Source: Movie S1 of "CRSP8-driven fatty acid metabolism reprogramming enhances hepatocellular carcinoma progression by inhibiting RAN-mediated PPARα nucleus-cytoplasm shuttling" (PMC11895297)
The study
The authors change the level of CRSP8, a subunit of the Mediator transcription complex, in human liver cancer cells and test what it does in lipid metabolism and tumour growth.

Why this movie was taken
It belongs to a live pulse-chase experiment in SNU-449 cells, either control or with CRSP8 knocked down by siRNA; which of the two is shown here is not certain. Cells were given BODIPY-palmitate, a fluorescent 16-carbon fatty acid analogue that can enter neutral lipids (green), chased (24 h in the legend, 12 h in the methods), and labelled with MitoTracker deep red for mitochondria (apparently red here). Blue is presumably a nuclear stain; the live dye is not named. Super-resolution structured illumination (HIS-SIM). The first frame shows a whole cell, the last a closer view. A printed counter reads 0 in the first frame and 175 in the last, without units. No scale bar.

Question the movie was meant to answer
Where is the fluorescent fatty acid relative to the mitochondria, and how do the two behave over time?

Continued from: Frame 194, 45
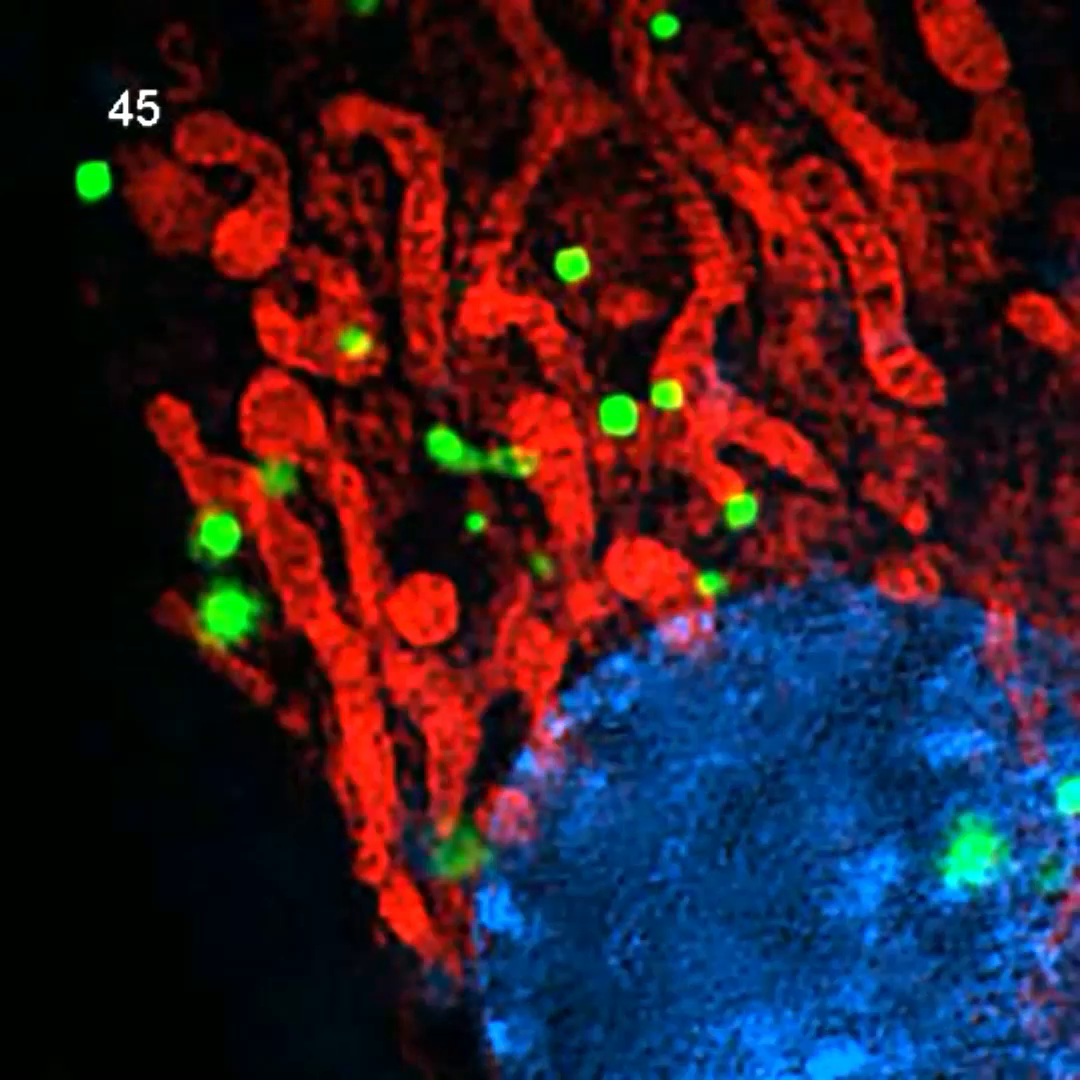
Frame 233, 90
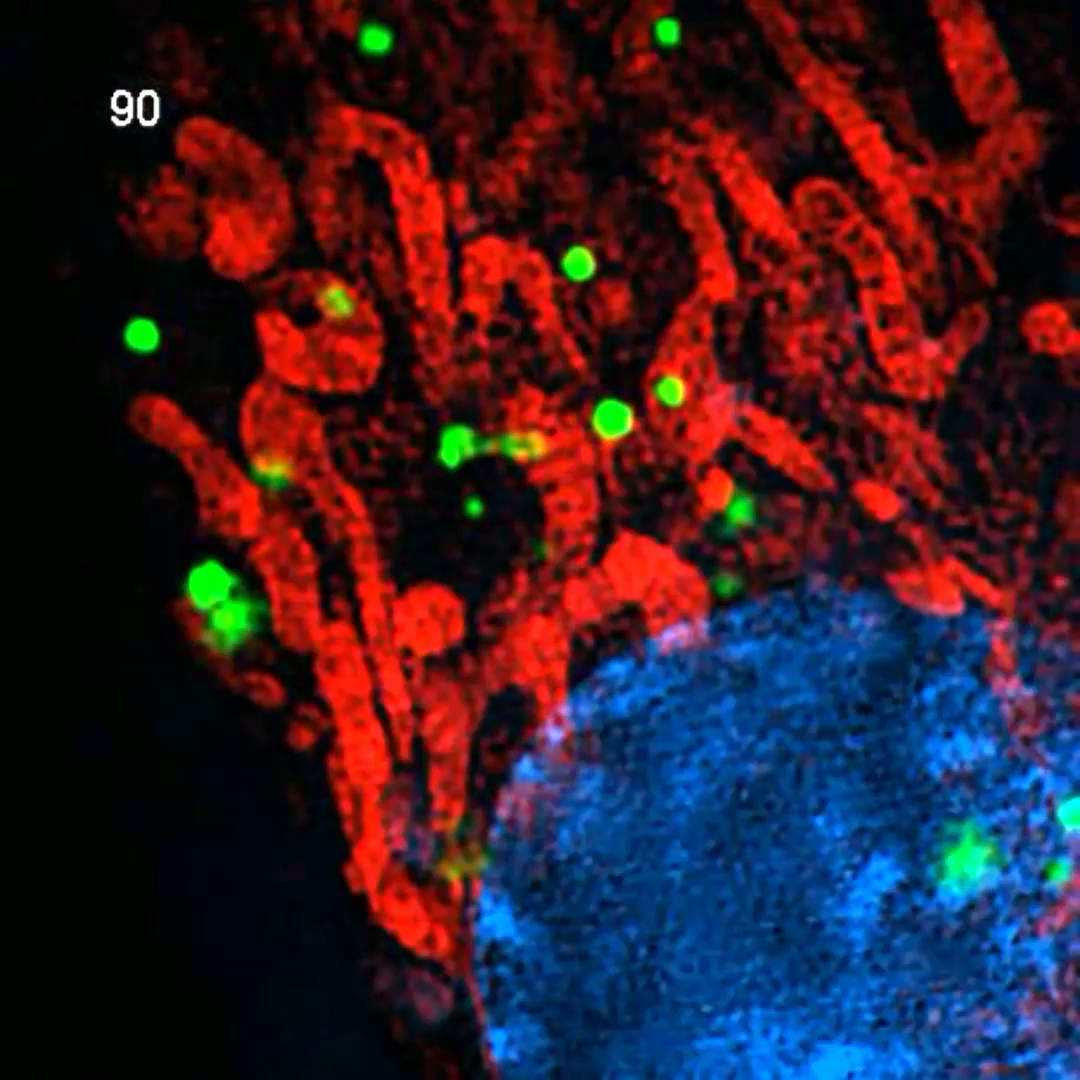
The cell moves its BODIPY-palmitate stores in different ways while keeping the fatty acid packaged. One free store at the cell edge holds still until about 55, runs inward to reach the neighbourhood of a mitochondrial tubule tip at 70, backs off by 75 and then stays a short way from the tip to 90. That fairly straight run and pause fits motor transport along a microtubule better than diffusion, and its first approach to the mitochondrion did not hold.

Two other stores keep mitochondrial company for longer. One stays in the junction between two mitochondria throughout. Another travels around the rim of a cup-shaped mitochondrion and ends at its upper side by 90. It stays against the rim, so it may be sliding along the surface while tethered, though both could be turning together. Neither set of mitochondria gains BODIPY signal.

The edge pair meets again by 60 and remains two-lobed as it turns, consistent with docking without coalescence.

The stretched store keeps its mitochondrial contact and nearly constant length while its neck thins without breaking. The mitochondrial end looks ring-like at 75 to 80, modestly supporting a membrane-bound endosome or lysosome, although reconstruction can hollow small spots.

Beside the nucleus, a rounded mitochondrion now forms an arch with its neighbour, by fusion or overlap.

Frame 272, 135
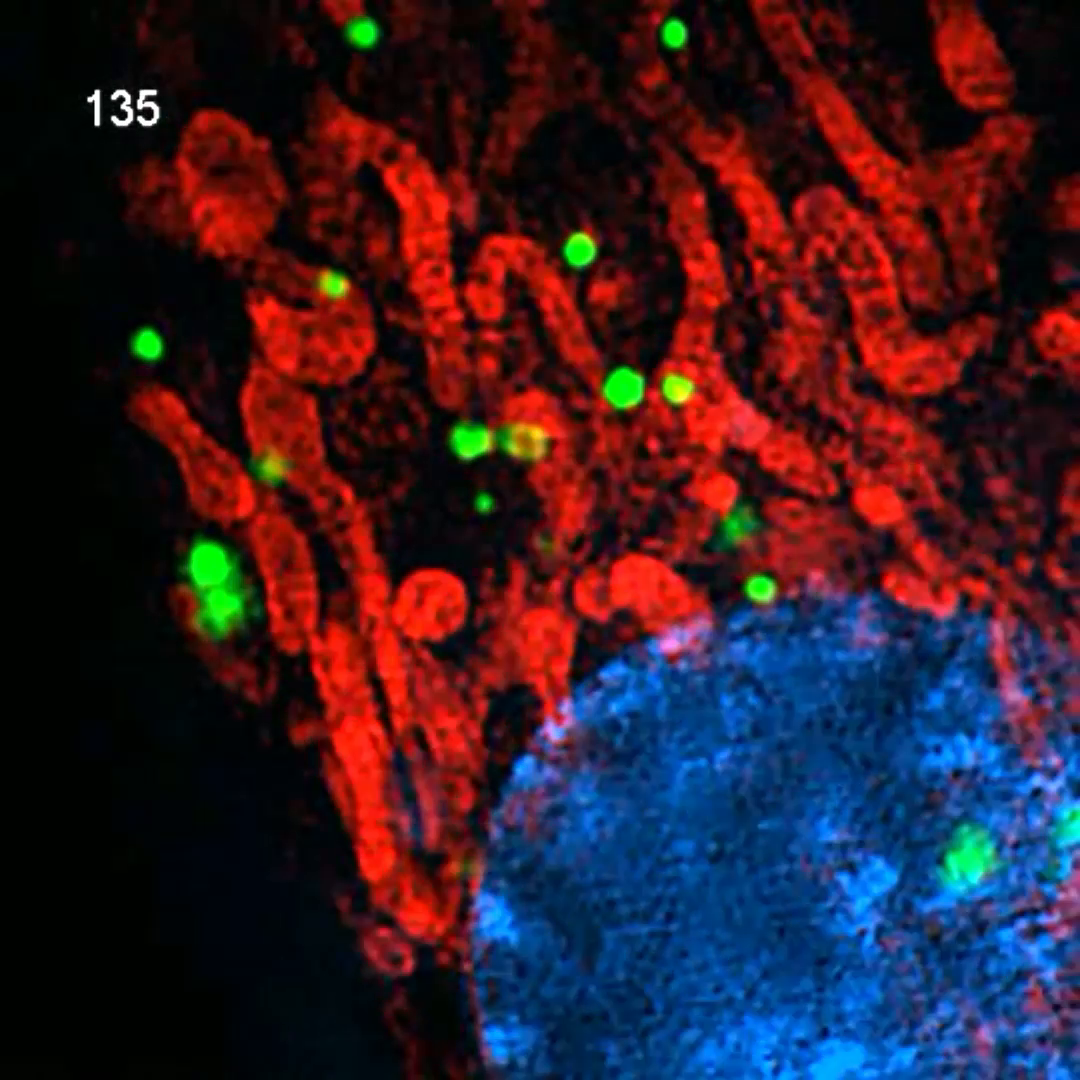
The cell is now shortening the stretched BODIPY-palmitate store: its free end moves back toward the mitochondrion while the neck persists, so the pull has probably eased while the tether holds. Its mitochondrial end appears as a ring from about 110, with MitoTracker signal in the middle. This adds modest support for a membrane-bound lysosome or endosome, although BODIPY wrapped around a mitochondrial tip would look similar.

Two stores near that contact draw closer without touching. Beside the nucleus, another slides along the envelope and sharpens by 120, while its neighbour vanishes by 120 and faintly returns by 135. Movement in depth explains both better than rapid uptake and release of fatty acid.

The near-continuous mitochondrial tubule at the edge separates into segments with rounded ends, by fission or by loss of overlap, so I now hold the earlier fusion reading more loosely. The arch beside the nucleus also regains a notch. Cristae-like banding is visible in several mitochondria, further evidence against lasting cristae loss.

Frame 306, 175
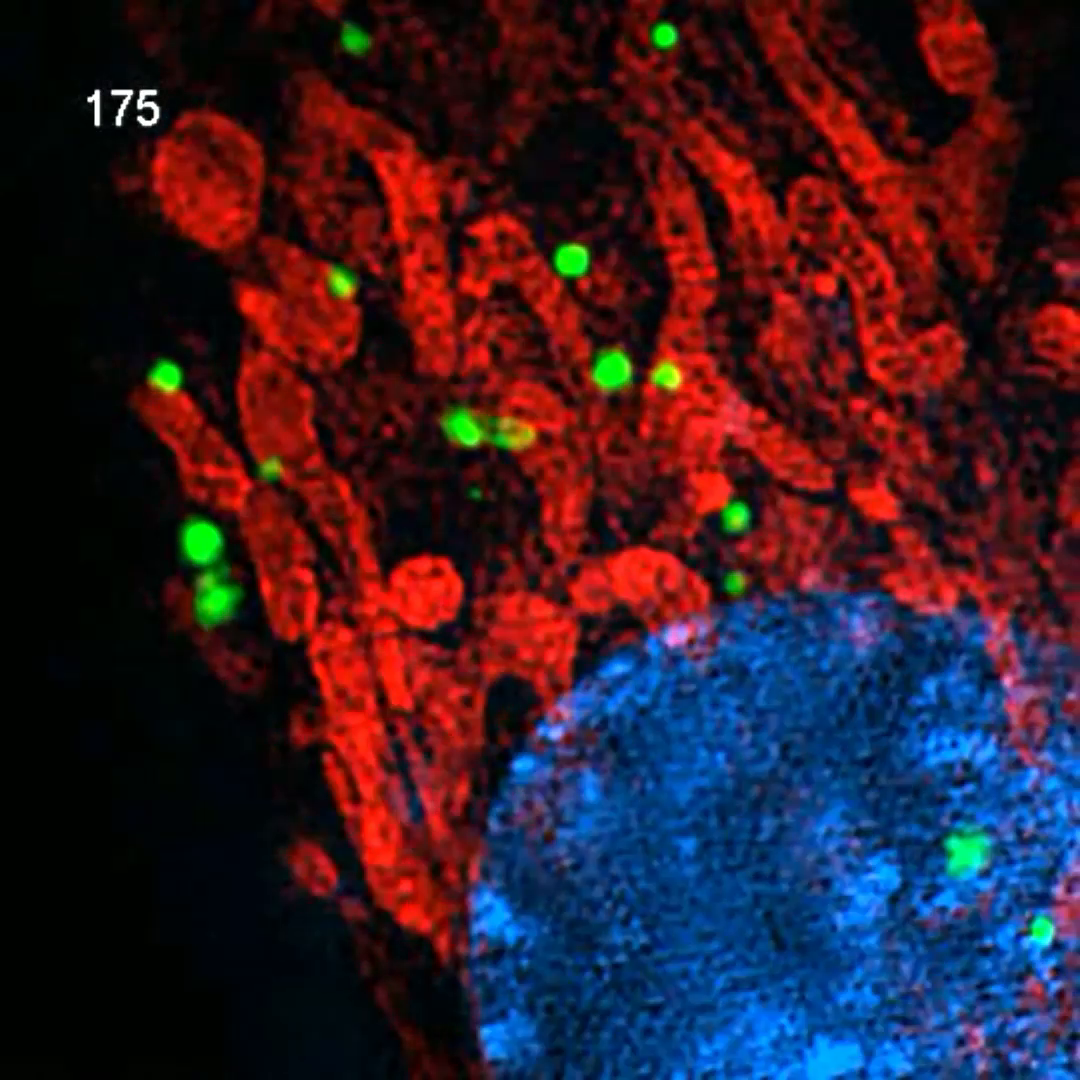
The cell brings a free BODIPY-palmitate store onto a mitochondrion: the store at the cell edge reaches a tubule tip by 140 and stays there to 175. This matches the contact in the wider view at the same count, as expected since both views show one recording. Its earlier approach near 70 did not last, so holding position now as the tubule shifts slightly suggests tethering, but no BODIPY spreads along the tubule. The store in the junction between two mitochondria also remains, after some 145 counts.

The stretched store's neck widens from about 145 and shows parallel bright sides around 160 to 165, while the store stays short rather than stretching again. A hollow neck continuous with the ring fits a tubular, membrane-bound endosome or lysosome better than linked droplets, although reconstruction can hollow thin objects.

The edge pair moves apart from about 145, leaving only a faint bridge, so its docking is loosening without coalescence.

The smallest free store, in the gap among the mitochondria, fades nearly to nothing between 140 and 175. Movement out of the imaged depth, bleaching and release of its fatty acid would look alike here.

The cup-shaped mitochondrion narrows its notch to a slit from about 155 while its store stays on the rim; turning is likelier than a real shape change. Overall, contacts persist without visible bulk fatty acid transfer, and oxidation remains unmeasured.

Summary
This liver cancer cell keeps its imported BODIPY-palmitate in small, mobile stores rather than spreading it through its mitochondria. Cells normally esterify fatty acids into droplet triglyceride or send them into mitochondria for oxidation. Membrane contacts may ease that exchange, and motors and tethers set where organelles meet; droplets elsewhere also alternate motor-driven runs with reversible pauses on mitochondria (PMC10582609).

In the whole-cell view, stores pair by 60, part or cluster again by 140 and partly separate by 175, so their contacts are largely reversible. The closer view shows the same recording again. There, one store stretches from a mitochondrial contact by 45, holds its length, then shortens from about 110. A store at the cell edge runs inward between 55 and 70, backs off from a tubule tip, then settles on it by 140 and stays to 175. Another follows a cup-shaped mitochondrion's rim by 90, and a third sits between two mitochondria from 30 to the end.

The mitochondria stay largely tubular, with local joining and separation that could be fusion and fission or overlap in depth. My early suggestion of progressive stress fragmentation did not hold up; part of the early change was a shift in imaged depth.

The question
The movie answers this partly. Most BODIPY-palmitate lies in puncta between or against mitochondria, with some over the nucleus (whole-cell frames at 0 and 95; closer view at 0). Roughly half to two thirds of the stores outside the nucleus lie at a mitochondrion, little more than chance would give in so dense a network, so only lasting or repeated contacts are informative. Both organelles move, and some puncta stay at mitochondrial surfaces while others come and go (closer view at 90 and 175). BODIPY signal within mitochondria does not rise, so bulk transfer of intact dye is not seen, although slow transfer or loss of fluorescent products could be missed. Overlap cannot separate contact from import, and without droplet or lysosome markers the stores remain unidentified.

The study's other movie, also of uncertain condition, likewise shows puncta and no filled mitochondria. Its summed store signal falls by about three quarters, against roughly a quarter from the peak here. Consumption, bleaching and focus could each explain that, so one cell of each kind shows no CRSP8 effect, and oxidation is not measured.

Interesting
First, one store stretches while one end stays on a mitochondrion (by 45), then shortens and shows a hollow-looking neck (110 to 175). It may be a tubulating lysosome or endosome carrying fatty acid, perhaps after lipophagy; opposing motor adaptors extend and retract lysosomal tubules in other cells (PMC12459091). I am moderately sure of the stretching but unsure of its identity; LAMP1 and perilipin-2 labels, then correlative electron microscopy, would test it.

Second, stores stay at mitochondrial surfaces: one between two mitochondria (30 to 175), one at a tip only on its second approach (70, then 140 to 175), and one along a rim (60 to 175). Tethers could hold them and allow sliding. I am fairly sure of sustained proximity, less of tethering. Fast three-dimensional imaging, contact reporters and depletion of candidate tethers such as perilipin-5 or MIGA2 would test it.

Third, MitoTracker signal over the nucleus rises about fivefold by 150 and comes to mark a branching line beside nearly fixed stores, while the other cell's stays constant. Branching envelope invaginations are known (PMC5547041), and mitochondria or dye could be filling such folds. I am sure of the rise but not of its cause, since slow focus drift could add to it; a z-stack with a lamin label would show it.

